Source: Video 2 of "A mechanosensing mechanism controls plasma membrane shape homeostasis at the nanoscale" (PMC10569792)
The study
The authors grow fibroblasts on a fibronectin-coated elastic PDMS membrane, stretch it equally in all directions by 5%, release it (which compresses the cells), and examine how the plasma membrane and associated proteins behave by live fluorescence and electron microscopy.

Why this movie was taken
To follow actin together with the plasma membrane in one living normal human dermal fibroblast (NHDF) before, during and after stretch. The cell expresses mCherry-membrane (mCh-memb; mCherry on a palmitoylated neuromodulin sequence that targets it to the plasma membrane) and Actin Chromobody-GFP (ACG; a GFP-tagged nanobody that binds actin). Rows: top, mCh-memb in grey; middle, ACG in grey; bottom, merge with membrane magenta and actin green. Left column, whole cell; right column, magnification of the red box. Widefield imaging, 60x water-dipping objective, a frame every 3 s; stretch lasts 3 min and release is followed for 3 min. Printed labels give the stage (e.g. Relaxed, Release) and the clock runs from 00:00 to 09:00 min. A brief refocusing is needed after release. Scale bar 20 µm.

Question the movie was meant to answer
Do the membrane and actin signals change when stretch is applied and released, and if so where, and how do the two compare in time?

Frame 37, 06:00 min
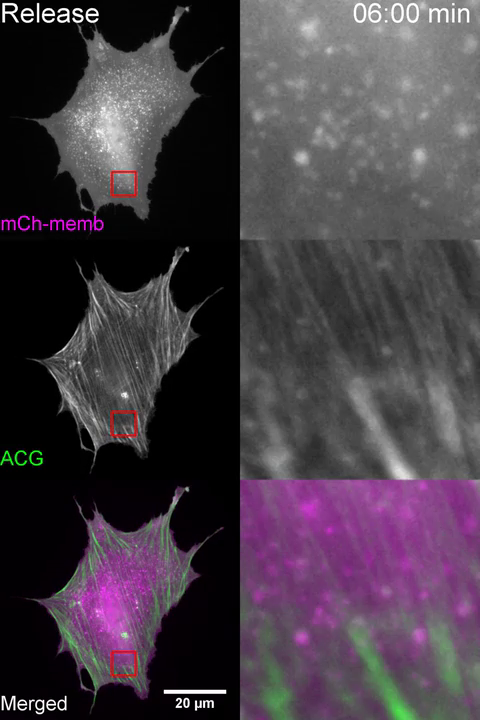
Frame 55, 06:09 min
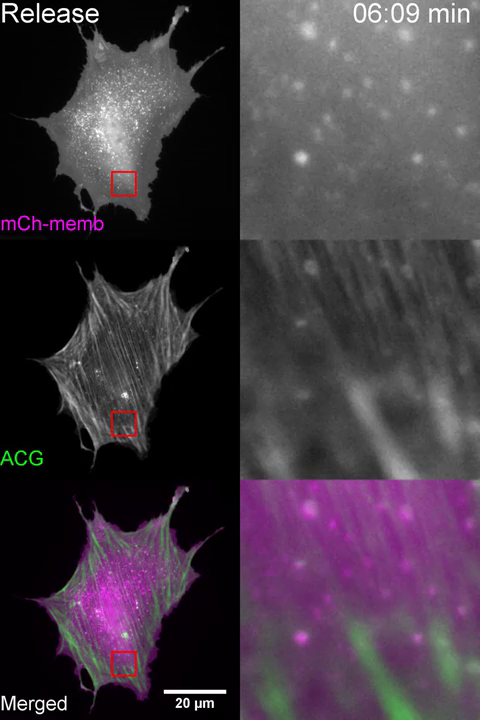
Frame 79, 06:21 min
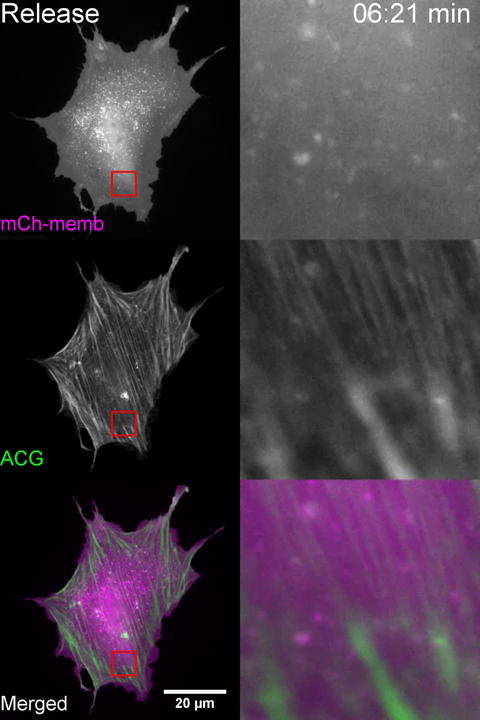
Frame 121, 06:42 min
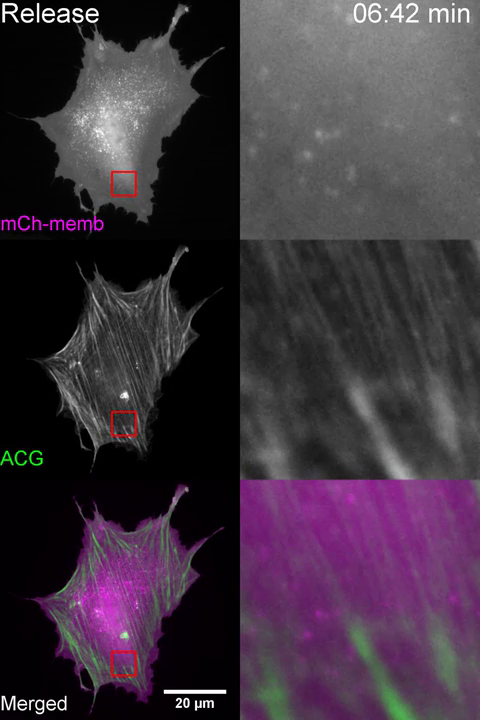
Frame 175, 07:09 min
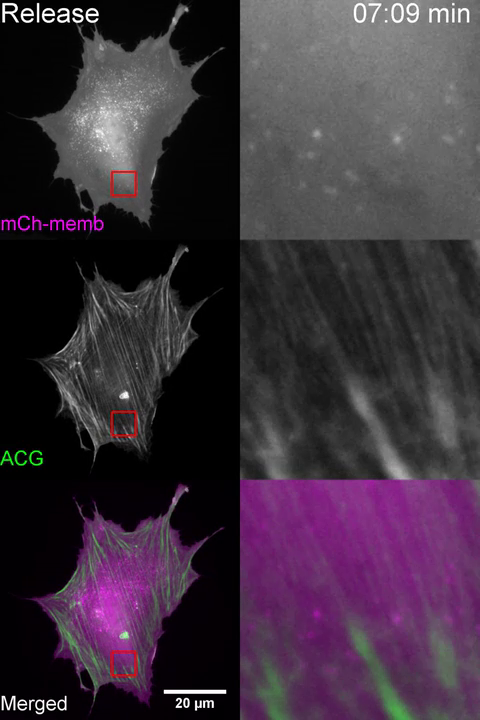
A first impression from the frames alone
A thin membrane fringe spreads after release, leads its actin, and restores the resting footprint. Seen: an mCh-memb fringe advances up to about 1.3 µm past the actin arcs while the anchored tips stay put. The footprint regains about 7% in a minute, reaches resting size by about 07:00 and then stops. Membrane is half filled in by about 06:10, actin only by about 06:30, and the fringe persists to 09:00. Inference: surplus surface flows or protrudes to the edge as puncta clear, so the rim is a second sink for excess membrane. Stopping near the earlier footprint could reflect a set point for area or tension, or simply exhaustion of the surplus. A faint early actin network could be missed in widefield.

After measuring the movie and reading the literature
Released cells regrow a thin edge skirt
When a stretched skin cell is let go, it ends up smaller than before and then within about a minute regrows a thin sheet around its edge, with membrane signal a few seconds ahead of actin; similar regrowth is clear in three of five other films and looks like ordinary edge protrusion.

Not tested, and needed for any cause: membrane tension, an unstretched time course, matched CK-666 and DMSO cells, and unclipped actin images. What follows is one cell with actin and five without.

A released fibroblast has more membrane than its footprint needs. The source paper follows the puncta that hold some of it. The edge also changes. In this cell the footprint is flat for two minutes at rest, rises only about 4% under stretch, falls to 0.946 of rest on release and regains 7.9% in a minute. Dropping the first 3 s in case of refocusing leaves 6.6%. The gain is a scalloped sheet in the bays between actin arcs. A ruffled edge was there before stretch and was smoothed by it, so I read this as protrusion resuming after unloading.

Membrane leads actin, briefly. Mean signals reach half-plateau at 15 and 33 s, in 12 of 12 segments, but with matched thresholds pixels lag by a median of 2.7-6 s, and 2-17% show actin first. A simulated dim, clipped channel lags by at most 0.6 s in this wave, so the lag is probably real. It is not special to release: later protrusions lag 1.8-2.8 s. A bleb-like start is not excluded.

The "resting footprint" claim fails in detail. Total area matches within about 2%, but outline overlap is 0.914 against 0.98 at rest, and only 28% of the fringe lay on ground covered before.

Regrowth is clear in three of five other movies (v1, v4, v13), weak in v3, where half the gain falls in the first 3 s, and nearly absent in CK-666. That cell had a deficit of only 1.2% and recovered 42% of it, against 60% with nitroblebbistatin, so Arp2/3 dependence is no more than suggested.

Is the rim a second sink? Label is conserved within bleaching in all six movies, but that also holds in CK-666 and says nothing about route. Puncta hold about 1.5-2% of area, too little for the 7.9% gain here, though unresolved folds could make up the rest. The puncta and fringe clocks do not match consistently.

The source paper's figures for this experiment analyse only puncta. Its predecessor already reports membrane at the edge after slow release and suggests lamellipodial re-stretching, while arguing that fast release hinders it. What remains new is the size and timing of regrowth after fast release: a new case of a known kind.

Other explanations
1. Bleb-like edge, membrane first and actin later (about 15%). For: lag of 2.7-6 s that survives the dimness/clipping control, slower actin fill than later protrusions. Against: flat scalloped sheets, faint actin by 06:06-06:09, later protrusions also lag. The nitroblebbistatin cell regrew (1 cell), but tension-driven outflow would not need fresh contraction.
2. Passive outflow of excess membrane without actin drive (about 15%). For: label conserved, half-time only 11 s. Against: little regrowth in 1 CK-666 cell, confounded by its small deficit.
3. Focus or threshold artefact for the spreading (about 3%; in v3, where half the gain falls in the first 3 s, it remains open). Against: four thresholds, sharp new scallops, steady rise for 40 s.
4. Area set point (about 5%). Against: 1 of 6 cells overshoots by 2% at +60 s, others end at 0.975-1.006; the outline differs.
5. Continued spreading of recently seeded cells. Against: flat footprint at rest in this movie.

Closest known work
PMC4490354 (Kosmalska 2015; opened in part), nearest: same assay. It reports that gradual de-stretch gives fewer reservoirs and membrane accumulations at the cell edge, and suggests actin polymerisation pushes the lamellipodium to re-stretch the membrane. Left as new: edge regrowth after abrupt release, which it says hinders such long-range transfer, its size and time course, and the short actin lag.
PMC4900667 (opened in part): neutrophils; raised membrane tension limits actin assembly, reduced tension activates it (citing Houk 2012, not opened). Same: tension-protrusion coupling. Differs: cell type, no release time course in the passages read.
PMC13015326 (abstract opening only): stress at the actin-membrane interface regulates branched-actin density in lamellipodia; not opened.
Source PMC10569792: actin lag at puncta only.

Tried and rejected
Resting footprint restored: only total area, roughly. Resolved puncta as sole source: too small in the main cell. Common clock for puncta and fringe: main 30 vs 11 s, v4 48 vs 18 s, v1 12 vs 15 s; no consistent link, and the puncta index is rough because it includes internal vesicles. Lag as mere dimness or clipping: simulated at -0.1 to 0.6 s, too small. Lag as special to release: it persists, shorter, in later protrusions. Arp2/3 dependence: dropped to a suggestion after comparing fractions recovered. First registration returned nothing; the affine-warped footprint fits worse than the unwarped one (0.897 vs 0.915) and was not used. My earlier remark on the Houk accession was wrong and is removed.

